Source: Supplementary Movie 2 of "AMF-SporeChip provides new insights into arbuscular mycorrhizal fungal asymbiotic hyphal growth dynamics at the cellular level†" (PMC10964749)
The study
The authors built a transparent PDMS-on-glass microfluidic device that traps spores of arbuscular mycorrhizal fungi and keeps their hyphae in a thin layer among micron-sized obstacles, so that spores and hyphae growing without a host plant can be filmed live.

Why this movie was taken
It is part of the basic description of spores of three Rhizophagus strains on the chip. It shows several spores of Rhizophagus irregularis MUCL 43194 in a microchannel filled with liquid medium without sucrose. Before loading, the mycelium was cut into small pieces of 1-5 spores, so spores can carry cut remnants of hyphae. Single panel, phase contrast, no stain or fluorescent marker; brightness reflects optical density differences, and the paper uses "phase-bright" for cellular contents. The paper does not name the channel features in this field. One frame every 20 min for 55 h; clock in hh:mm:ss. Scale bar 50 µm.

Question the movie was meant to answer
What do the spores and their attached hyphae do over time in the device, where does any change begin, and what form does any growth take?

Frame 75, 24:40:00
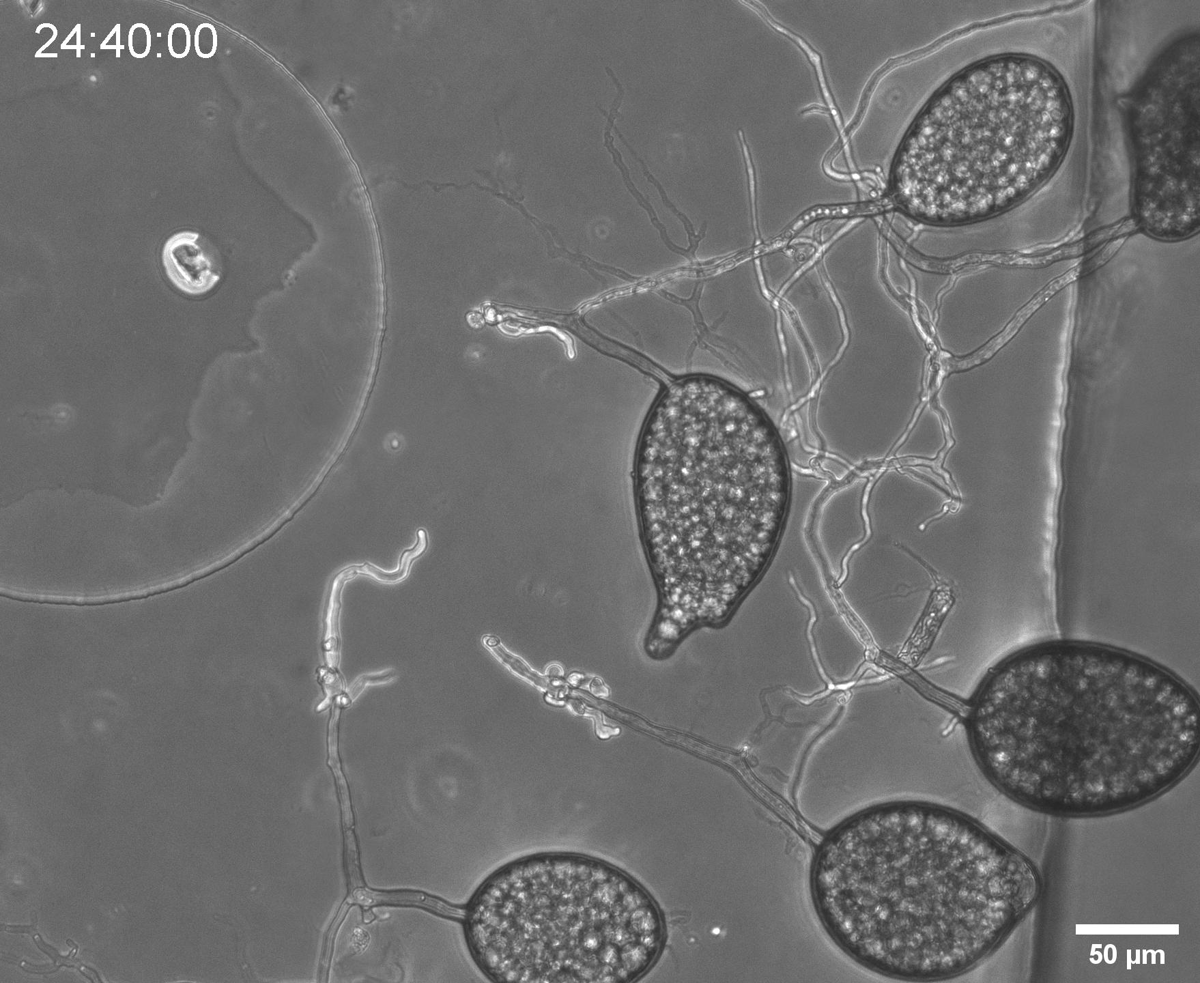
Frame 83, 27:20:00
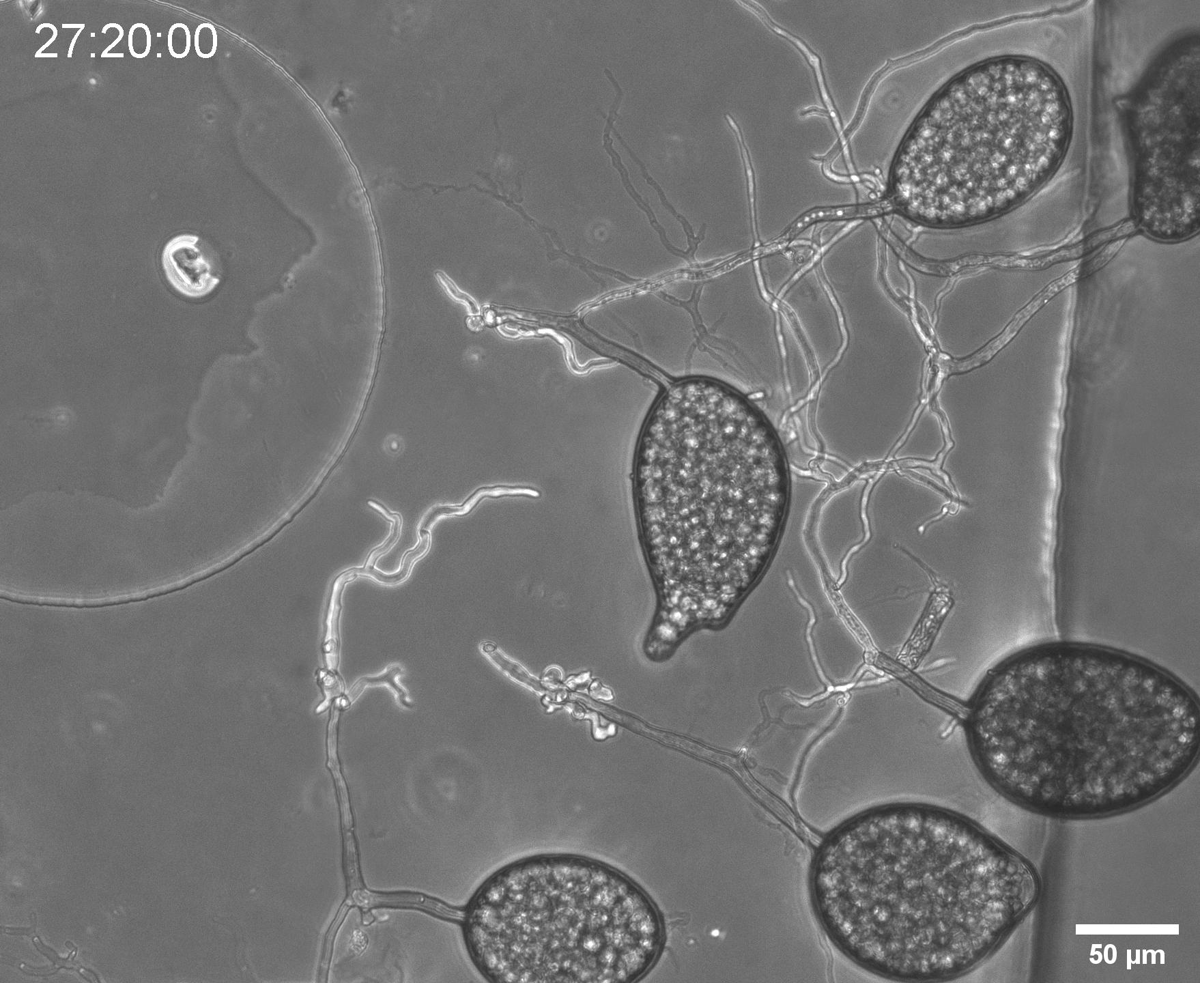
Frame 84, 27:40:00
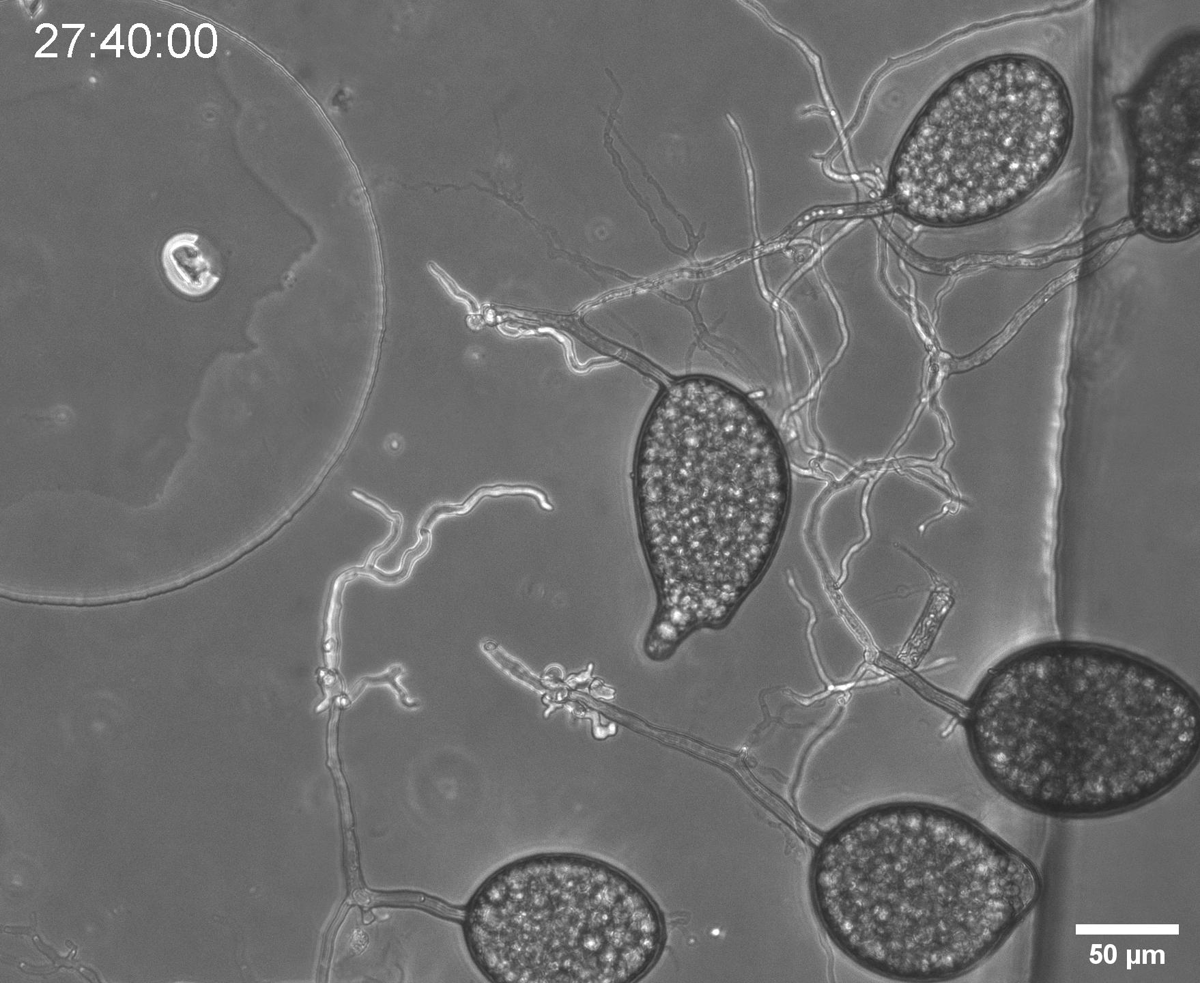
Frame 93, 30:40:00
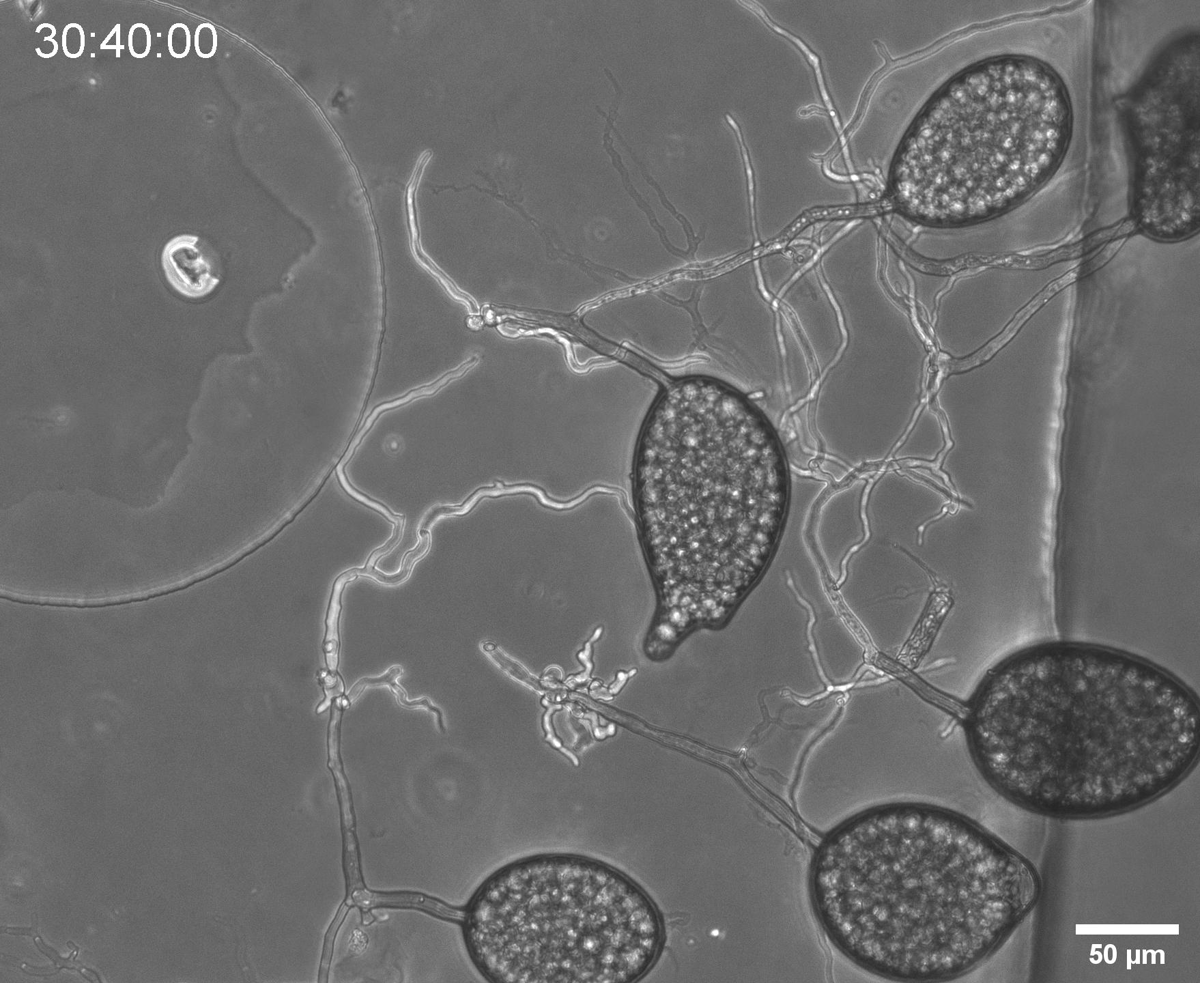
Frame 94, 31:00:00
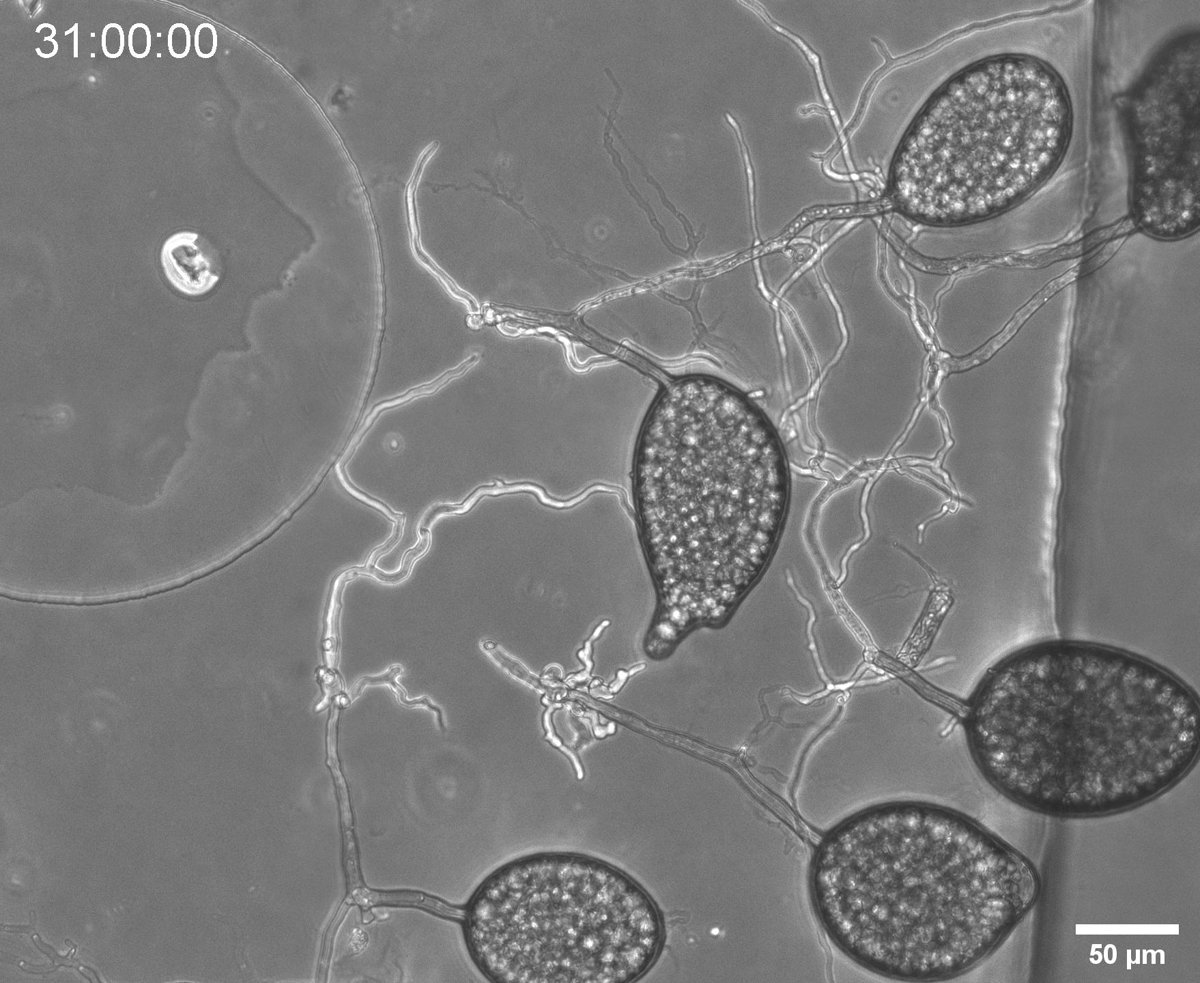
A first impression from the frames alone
A tip idle for more than 12 h restarts from its old end as the main explorer, leaving a ring-like junction. Seen: the tip stops by about 20:20, its segment develops cross-lines and it holds a round feature at its end. At about 33:00 a hypha emerges from the stopping point and grows at about 0.5 µm/min, and a small ring-like mark stays at the junction. Known: AM fungi form septa when cytoplasm withdraws. Inference: the old apex may have been sealed and later breached by a new apex from behind, or reactivated in a segment that never fully sealed.

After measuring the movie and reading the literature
Fungal tip pauses 12 hours, then regrows thinner
In one case, a young hypha of a root-symbiotic fungus stopped, showed a small ring at its end as it stopped, stayed still for about 12.5 hours without visibly emptying, and then a thinner hypha grew from that end; whether a hidden cross-wall had formed is untested.

A single tip is at issue, and three tests that would settle its cause (a z-stack, wall and membrane stains, apex markers) cannot be made on this movie.

The cut end of the lower spore's hypha produces a stout germ tube. It advances at about 0.2 µm/min and stops at 20:00-20:20, some 37 µm along the measured axis. The tip stays within about 1.5 µm until 32:40-33:00, when a hypha about 60% as wide emerges from the same end. It starts slowly and later averages 0.50 µm/min. Registration shifts are below one pixel. The pause of about 12.5 h and the restart are therefore seen.

Two parts of the first reading fail. The ring is not left by the restart: it appears as the tip stops. The cross-lines are not septa that develop in the pause: the bands exist while the tube grows. Nor does the tube empty as an abandoned one would. A side branch in the same movie loses about 80% of its distal contrast in four frames with a sharp border; the paused tube shows no such front. It does dim, most in its middle (-35%), more than focus explains (-13%), so slow partial loss of contents remains possible.

The best reading is a pause of a largely filled tip that resumes at the edge of its old apex. This is close to the first reader's second option, reactivation without full sealing; the first, sealing and breach, lacks support but a thin wall under the ring cannot be excluded. The sudden crispness of the tip as it stops suggests that it met the floor or roof, with the ring as contact patch. Against this, two other tips turned or branched within about 1-2 h, a neighbour tube carries a round mark on its flank with no stopped tip, and Neurospora shows no delay on hitting walls. What held the tip for 12 h is unknown.

The long pause was found in 1 of 3 tips examined closely here, and in 0 of 5 other movies, three of them only sparsely viewed; two show looser, untimed events. The source paper describes frozen hyphae that later retract and pauses after retraction; its Fig. 2b shows this tube but apparently ends an hour before the restart. Regrowth at a wound through a septum is known for this species. What remains as new is modest: one filled-looking, frozen tip that grew again.

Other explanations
1. Old apex sealed by a septum and breached from behind (about 15%). For: cut AM hyphae form a septum and tips emerge through or behind it (PMC7989550); narrower outgrowth and a marked junction; some dimming. Against: no septum resolved, no emptying front, ring dates from the stop. A thin septum under the ring cannot be excluded with the 20x/0.45 NA objective.
2. New branch at the edge of the old apex rather than the same apex (about 15%). For: leaves at an angle, slow and thin. Untestable here.
3. Reversible retraction with septa as in the source paper (about 7%). Against: no front, while the method found one in 1 of 1 control branch. For: gradual loss of contrast, strongest mid-tube.
4. Artefact: drift, splice, or another hypha passing (<3%). Against: shifts ≤0.8 px; growth is continuous from the ring and nothing arrives beforehand.

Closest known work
Nearest: PMC10964749 (source, opened). Same strain and device; long freezes without retraction, and restarts after pauses. Differs: the freezes described end in retraction, the pauses of up to 12 h follow emptying and septation, stop-and-go stops are 3-4 h. Left as new: one filled-looking tip that restarted from its old end after about 12.5 h.
PMC7989550 (opened, passages): hyphal healing in R. irregularis and Gigaspora; septum, then tips through or behind it. Differs: cut hyphae, not an intact stopped tip.
PMC8092280 (opened, passages): Neurospora loses polarity in or after 1 µm channels and regrows as branches. Differs: septate fungus, swelling.
PMC6613077 (opened, passages): Neurospora hits walls and splits apically without delay. Differs: no long arrest.
Six searches found no paper on an intact AM tip restarting with a ring; older AM work on arrest outside this open set was not reachable.

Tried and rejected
Septa from phase bands: present during growth. Retraction: no front, with a working control, though uneven dimming remains unexplained. Ring as scar of the restart: predates it by about 12 h. Ring as a specific sign of arrest: not kept, a neighbour tube has one on its flank. Knob on the middle spore's cut end (formed by frame 28, outgrowth frame 76) as a repeat: a wound outgrowth, not a tube that stopped. Frame-109 rate spike: crossing artefact.

